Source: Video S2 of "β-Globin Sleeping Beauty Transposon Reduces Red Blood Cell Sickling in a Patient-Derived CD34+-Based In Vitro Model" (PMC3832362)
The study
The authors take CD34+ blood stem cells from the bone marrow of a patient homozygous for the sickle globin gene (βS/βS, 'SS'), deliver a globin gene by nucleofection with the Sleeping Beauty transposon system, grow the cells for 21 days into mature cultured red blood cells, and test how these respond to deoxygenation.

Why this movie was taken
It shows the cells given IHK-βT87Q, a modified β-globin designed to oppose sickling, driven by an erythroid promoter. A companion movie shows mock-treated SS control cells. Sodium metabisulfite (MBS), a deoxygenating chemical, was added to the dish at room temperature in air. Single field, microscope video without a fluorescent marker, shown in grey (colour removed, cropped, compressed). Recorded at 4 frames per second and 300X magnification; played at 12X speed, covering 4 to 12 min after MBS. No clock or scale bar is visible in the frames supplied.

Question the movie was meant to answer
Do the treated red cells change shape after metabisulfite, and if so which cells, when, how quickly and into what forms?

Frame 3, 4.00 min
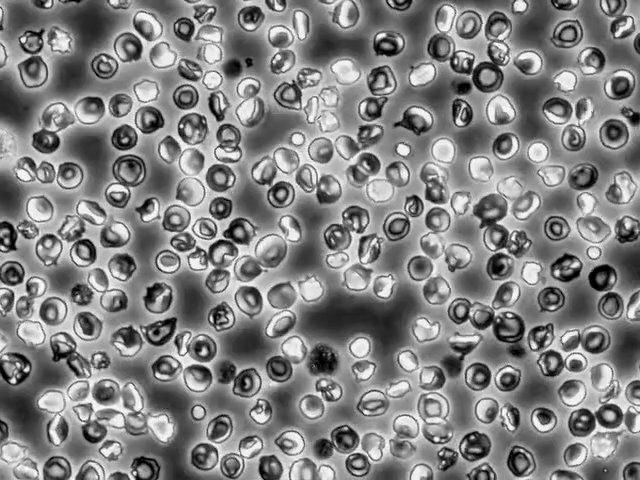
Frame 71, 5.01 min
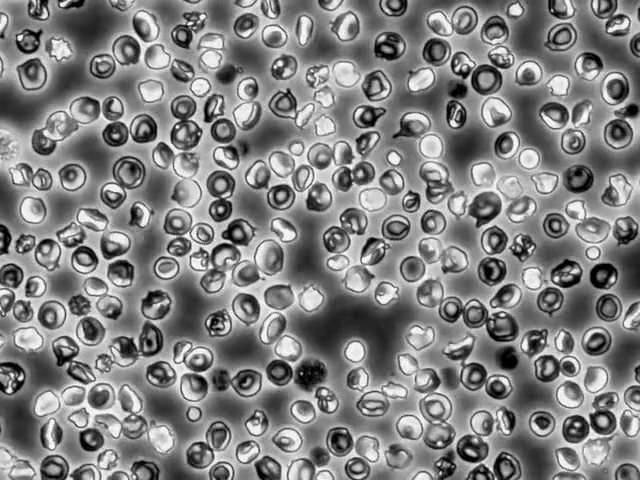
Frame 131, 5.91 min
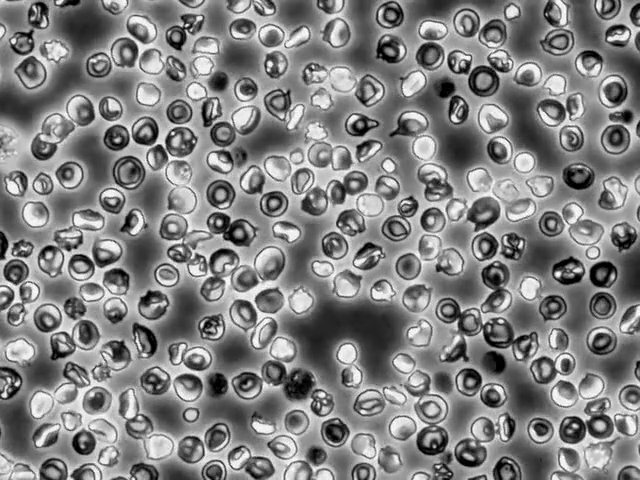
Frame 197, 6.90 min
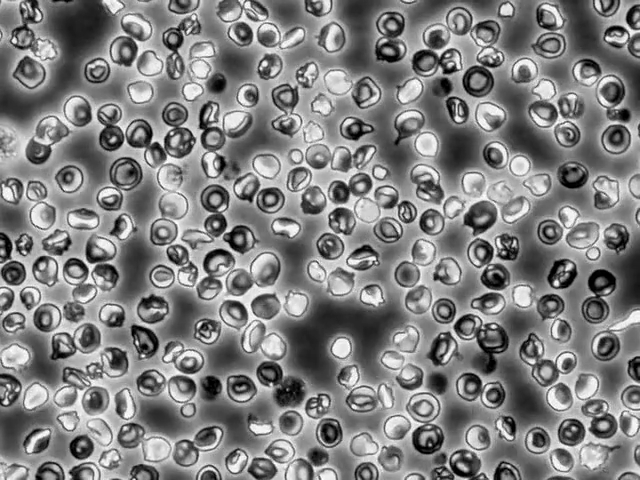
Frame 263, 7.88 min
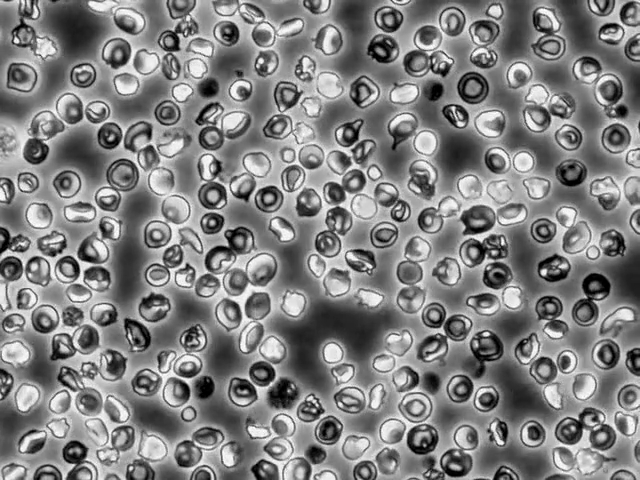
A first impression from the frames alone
The treated population looks shifted in time as a whole, not like a mix of unprotected and protected cells. Seen: two cells convert at about 5.2-5.4 min, almost none until 7.5 min, only about 3% by 8 min, then many between 8.9 and 10.9 min. By the same by-eye counts, about half of the mock cells had changed by 8 min. Established: transposon delivery and integration differ between founder cells, so a treated culture should contain some unmodified cells. Inference: if a sizeable unmodified fraction kept mock-like kinetics, a clear early wave should appear before 8 min, and it is nearly absent. Either almost every cell carries some delay, including cells that later sickle, or the treated dish lost oxygen more slowly and its clock is offset. The two readings differ greatly in what the movie says about gene transfer.

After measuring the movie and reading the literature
Treated dish sickles late; probably a dish difference
In this one movie only 2 of 87 scored treated sickle red cells had changed shape by eight minutes, against 34 of 68 untreated cells in the companion movie, but the cause was not tested and a difference in conditions or timing between the two dishes is more likely than the gene reaching nearly every cell.

The cause of the delay cannot be tested with this material: there is one treated dish, one mock dish, no oxygen record and no per-trial curves. What can be tested is whether the treated field lacks an early wave, and it does.

When oxygen falls, sickle haemoglobin polymerises after a delay and the cell snaps into a crescent or spiky form. If only some cells carried a protective globin, the rest should follow the control schedule. I tracked cells in both movies, mixed them in unlabelled strips and scored conversion. By 8 minutes 2 of 87 treated cells had changed against 34 of 68 mock cells; by 12 minutes 25 against 49. Counting every unclear treated strip as early gives 4 of 89. The simple mixture of mock-like and never-sickling cells fits worse than delay plus fewer sickling, with or without the single earliest cell. A shift and a stretch cannot be told apart, so 'late, and fewer' is the most that can be said.

This test assumes that both dishes lost oxygen on the same clock. If the treated dish was slower, an ordinary mixture could hide in it. The paper's own data point that way. Its curve pooled over four treated trials does have an early wave, about 16% at 8 minutes. This movie is below that at 8 minutes but agrees with it at 10 and 12. The unmodified-globin curve also starts about a minute late and then catches up with control. The treated field is more crowded. Reported gene transfer is modest: 6% HbA and 15-20% sufficiently expressing progeny, and 5% marked colonies in earlier work with a similar vector.

Several results count against this reading. An offset alone does not explain the lower extent. Crowding within a field did not predict conversion time. The lag, 3.5 minutes, exceeds the one-minute offset visible in the figure. My mock counts exceed the published control at every time compared, so either that dish was fast or my scoring was looser. I therefore put a dish or clock difference, added to a modest real effect, at about 65%, and near-universal low-level protection at about 10%.

A caution: Figure 3B's fields switch rows between 8 and 12 minutes, and Video S2's edge resembles, by eye, the field labelled 'Control' at 4 and 8 minutes. Misplaced panels are likeliest; the published correction could not be read.

The average delay is already in the paper. The shift-versus-mixture question is not, and these two movies cannot answer it.

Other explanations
1. Nearly every treated cell carries some protective globin. ~12%. For: mock-like fraction at most 15% (22% worst case) in this movie; SB100X coding sequence still amplified at day 15. Against: HbA about 6% and authors' estimate of 15-20% of progeny expressing enough; dsRed visible in only some cells at day 4; 5% DsRed+ colonies with the cis vector earlier (cord blood, other cargo); pooled early wave. Per-cell expression untested.
2. Protected cells that never sickle plus unmodified mock-like cells. ~5% for this movie. Against: AIC; 80% mock-like predicts 35 early converters, 50% predicts 22, 25% predicts 11, versus 2 seen. This test borrows the clock of the mock dish, so a slow treated dish would hide such a mixture: it is rejected only if the two clocks agree. For: it is the paper's reading.
3. Delay from nucleofection or DNA toxicity, not the transgene. ~10%. For: IHK-T87Q day 0-4 yield is about half of non-nucleofected, below mock. Against: IHK-beta has a similar yield loss but near-control sickling.
4. Mislabelled or differently trimmed movie. ~7%. Fig 3B rows swap fields: the triangular-cell field of 'Control' 8m reappears as 'T87Q' 12m, and the field of 'T87Q' 8m as 'Control' 12m. The left edge of Video S2 resembles the 'Control' 4m/8m field, by eye only. Misplaced panels are the simplest account. A 2014 correction could not be opened.
5. Scoring or tracking error. <2%: same scoring finds 34 early events in mock; worst case still 4/89 vs 34/68.

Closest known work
Nearest: PMC3832362 (source, opened): the delay and reduced extent as pooled curves, explained by a protected minority. Left as new: a per-cell count and model comparison in the two displayed movies, showing that the displayed treated movie has almost no early wave while the pooled curve has one. That is a re-reading of published data, not a new biological result.
PMC3247234 (opened, passages): same vector family; 5-8% DsRed+ cord-blood colonies, variegated within colonies; no sickling.
PMC11008125 (opened, passages): individual patient cells under controlled deoxygenation, drug slows sickling; no gene transfer.
PMC10511721 (opened, passages): single-cell HbF and polymer after BCL11A gene therapy; graded protection at fixed oxygen, no delay times.
PMC5470227, PMC11091523, PMC13150679: search results only, not opened.
The searches returned no paper testing shift versus mixture in gene-treated cultured cells; openly licensed titles and abstracts only.

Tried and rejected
Gradient-peak seeding landed off cells and was replaced. Identical curves, simple mixture and pure equal-plateau shift fit worse. The 3% mock-like subgroup vanishes when one cell is removed. Shift versus stretch: undecided. Within-field density and position: no correlation, which does not support the crowding idea. Frame repeats, splices, saturation, drift: not the cause. Template matching of Fig 3B to the movies: impossible, figures are not in the sandbox. Correction notice: not readable. No oxygen record, per-trial data or second treated movie, so the cause stays untested.

